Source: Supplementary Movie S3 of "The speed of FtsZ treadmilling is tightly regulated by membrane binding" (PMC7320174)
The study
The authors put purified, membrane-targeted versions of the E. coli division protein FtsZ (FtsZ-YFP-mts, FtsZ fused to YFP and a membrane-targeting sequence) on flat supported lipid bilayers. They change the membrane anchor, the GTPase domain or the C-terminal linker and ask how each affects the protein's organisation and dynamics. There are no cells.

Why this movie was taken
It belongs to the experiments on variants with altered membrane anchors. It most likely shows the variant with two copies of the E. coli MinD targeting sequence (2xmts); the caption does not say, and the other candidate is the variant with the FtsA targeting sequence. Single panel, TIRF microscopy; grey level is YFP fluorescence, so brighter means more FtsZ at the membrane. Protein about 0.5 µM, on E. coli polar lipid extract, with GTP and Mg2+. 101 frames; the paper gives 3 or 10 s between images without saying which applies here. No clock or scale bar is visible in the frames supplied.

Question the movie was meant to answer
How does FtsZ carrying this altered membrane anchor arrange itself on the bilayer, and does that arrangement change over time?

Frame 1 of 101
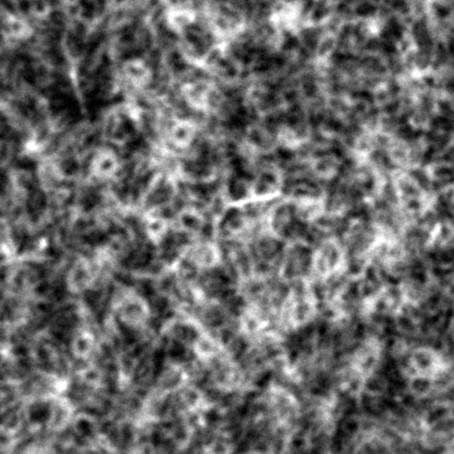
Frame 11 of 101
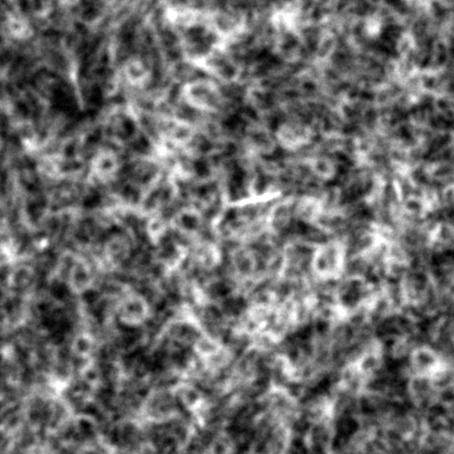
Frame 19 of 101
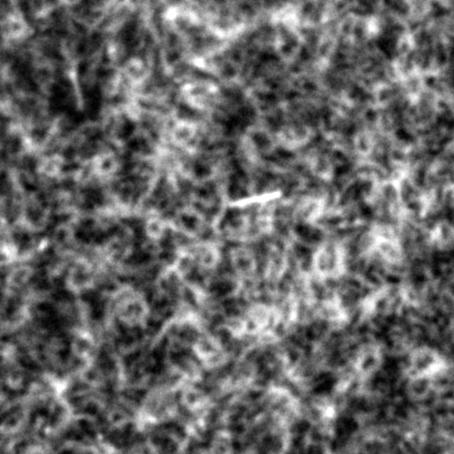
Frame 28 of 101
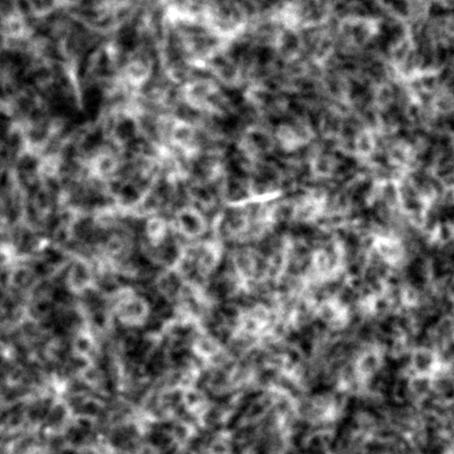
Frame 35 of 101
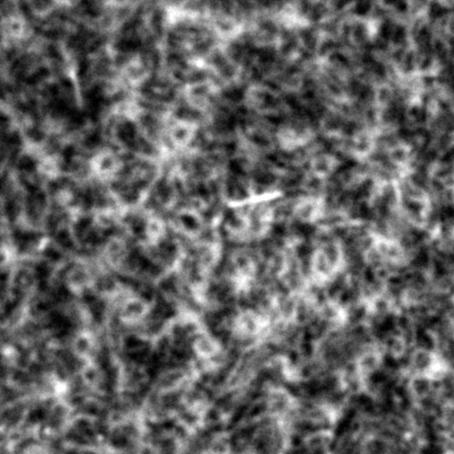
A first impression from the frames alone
A wide ring is replaced by a narrower one through an inward coil whose winding fits growth at the inner end. Seen in frames: a wide ring (clear at frames 9-12) becomes an inner loop with an outer arm on its right (frames 26-50). The arm then fades, leaving a narrower closed ring (frames 58-63). The free outer end lies at upper right, and following the arm clockwise appears to lead down and inward. Other clear rings circulate clockwise. Inference: if this coil has the same polarity, its growing end is inside and its shrinking end is the outer arm, so treadmilling alone would wind it inward and remove the arm. That gives a simple route to ring tightening. My notes found no clear clockwise travel in the coil itself, and this is one case.

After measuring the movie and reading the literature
One FtsZ coil loses its outer arm first
In one coil (1 of 1 measured) of the bacterial division protein FtsZ, material travels clockwise and inward and the outer arm empties from its free end, leaving an inner turn that was already there; other coil-like shapes did not show that winding direction decides the outcome.

FtsZ filaments grow at one end and shrink at the other, so curved filaments on a membrane appear as rings that rotate one way. The first reader saw a wide ring become narrower through an inward coil and proposed that this polarity winds the ring tighter. The supplement identifies the movie as the double-anchor variant, one frame every 3 s.

What came out against the proposal comes first. The inner turn is not made by winding: it is visible in frame 1, and the walls stay almost in place. Winding direction did not predict which lane survived in other coil-like sites (219 of this hand, 159 mirror, p=0.72), and in this movie it leaned the other way. Ring size does not fall. Which end grows cannot be tested, because ends are not labelled, and there is no single-anchor movie. The matcher finds many false coils, equally in both hands in the static mutant, so the population result is weak evidence and not disproof.

What remains is one coil, 1 of 1 measured. Its arm runs from upper right clockwise and inward. The arm disappears in strict order from its free end, frame 26 near the tip to frame 79 near the bottom, at all 10 positions measured. None of 277 scorable random placements of the same path was so ordered, although few of those were bright arms that faded. Meanwhile the inner turn brightens. Drift, focus and bleaching cannot do this.

The reader saw no travel in the coil. Along its path, intensity moves inward at about 1.3 px per frame, beyond all 60 random placements in this movie and in all four time windows. It is clearest in the arm and weak in the inner turn, and a plain-ellipse measure was inconsistent. Rings in the movie turn clockwise, 18 to 1, in 3 of 3 active movies, with no clear bias in the static mutant. So the shrinking end is probably outside; that is inference. The arm retreats at half the speed of its features and total signal falls by a fifth, which suggests a bundle losing its supply and not one filament winding in. A closed ring with a separate feeding tail is not excluded.

Clockwise growth and trailing-edge loss were already described for the single-anchor protein (PMC5979038), and spirals of chiral filaments have been simulated (PMC10709145). The source paper reports directional rings; all five figures were viewed and none follows a coil, but S2 and S4 Fig images could not be opened. This is a single measured example of known treadmilling, of modest interest.

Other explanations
1. Closed inner ring plus a separate tangential clockwise arm that feeds it and then disperses (about 30%). For: inner loop looks closed in frames 26-30 and 58-63; weak inner-turn travel. Against: a continuous bright ridge joins arm and loop in most blocks. Resolution cannot exclude it.
2. True inward winding that shrinks a wide ring (about 5%). For: inward travel and outside-in loss. Against: inner turn present from frame 1, walls nearly fixed, ring sizes flat.
3. Chance waxing and waning of lanes with no role for polarity (about 5%). For: fate unrelated to winding or to flow across 378 coil-like detections. Against: loss order not matched in 0 of 277 random placements, though few of those were bright arms that faded.
4. Focus, drift or bleaching: excluded as main cause, because the inner lane brightens while the outer fades and drift is sub-pixel.

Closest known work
NEAREST: PMC5979038 (opened by passages): FtsZ-YFP-mts on bilayers; clockwise polar growth of single filaments into rings, breakage and destabilisation at the trailing edge, treadmilling fragments, rings at 34 nm/s. Same: clockwise polarity, loss at the trailing end. Left as new: only a double-anchor, two-turn example timed along its path, with the inner turn surviving; passages seen do not describe this.
PMC10709145 (opened by passages): curved active filaments form chiral rings; low-flexibility simulated filaments form rotating spirals; FtsZ L169R spirals in vivo mentioned. Differs: no report found of outer-arm loss leaving an inner ring.
PMC6016244 (opened by passages): clockwise swirls with ZipA; no coil fate found.
PMC8175707 (opened by passages): FtsZ compresses spring-like lipid tubes; three-dimensional, driven by torsion.
PMC2776577 (opened by passages): spiral clusters and rolls in a lattice model of FtsZ on surfaces; no treadmilling coil fate found.
PMC6566678 (opened by passages): binding strength changes filament shape; no treadmilling coils found.
PMC11473364, PMC11919738 (search abstracts only, not opened): ordering by dissolution of misaligned filaments; Vipp1 spirals converging to a central ring, a different protein.

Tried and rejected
First crops were placed too low and not used for the result.
Single-scale circle cross-correlation was dominated by very small rings and gave unreliable directions; replaced by stricter rings with a synthetic test. Random circles in a check also gave CW/CCW hits: S3 9/3, S4 4/4, S2 13/11, S1 9/3.
Idealised spiral templates failed the positive control (known coil 0.61 for both hands); counts discarded.
A template made from the coil separated own hand from mirror on the known coil (0.79-0.86 against 0.63-0.76 away from template frames), but hits elsewhere were about equal in both hands (S3 104/115, S4 73/63, S2 74/50, static S1 47/47), few convincing by eye.
Fate test: known coil +20.6, +59.1, +35.8 (inner minus outer change), but the first mirror fit on it also gave +11.7. Pooled active detections, 219 own and 159 mirror: flow differs as expected (0.37 against -0.19, p=0.0005; sites repeat across windows, so p is optimistic), fate does not (-1.0 against -2.9, p=0.72; flow-fate correlation -0.05). By movie: S3 opposite (p=0.03), S4 agrees (p=0.01), S2 null (p=0.27); S3 alone shows no flow difference (p=0.39).
Arm-order null: the path was fitted to the known coil and not to random sites, so it favours the known coil. Among bright-then-faded placements at the looser cut, median order was weak: own/mirror 0.27/-0.37 (S3), -0.15/0.19 (S4), -0.14/0.30 (S2); no own-hand bias to outside-in loss.

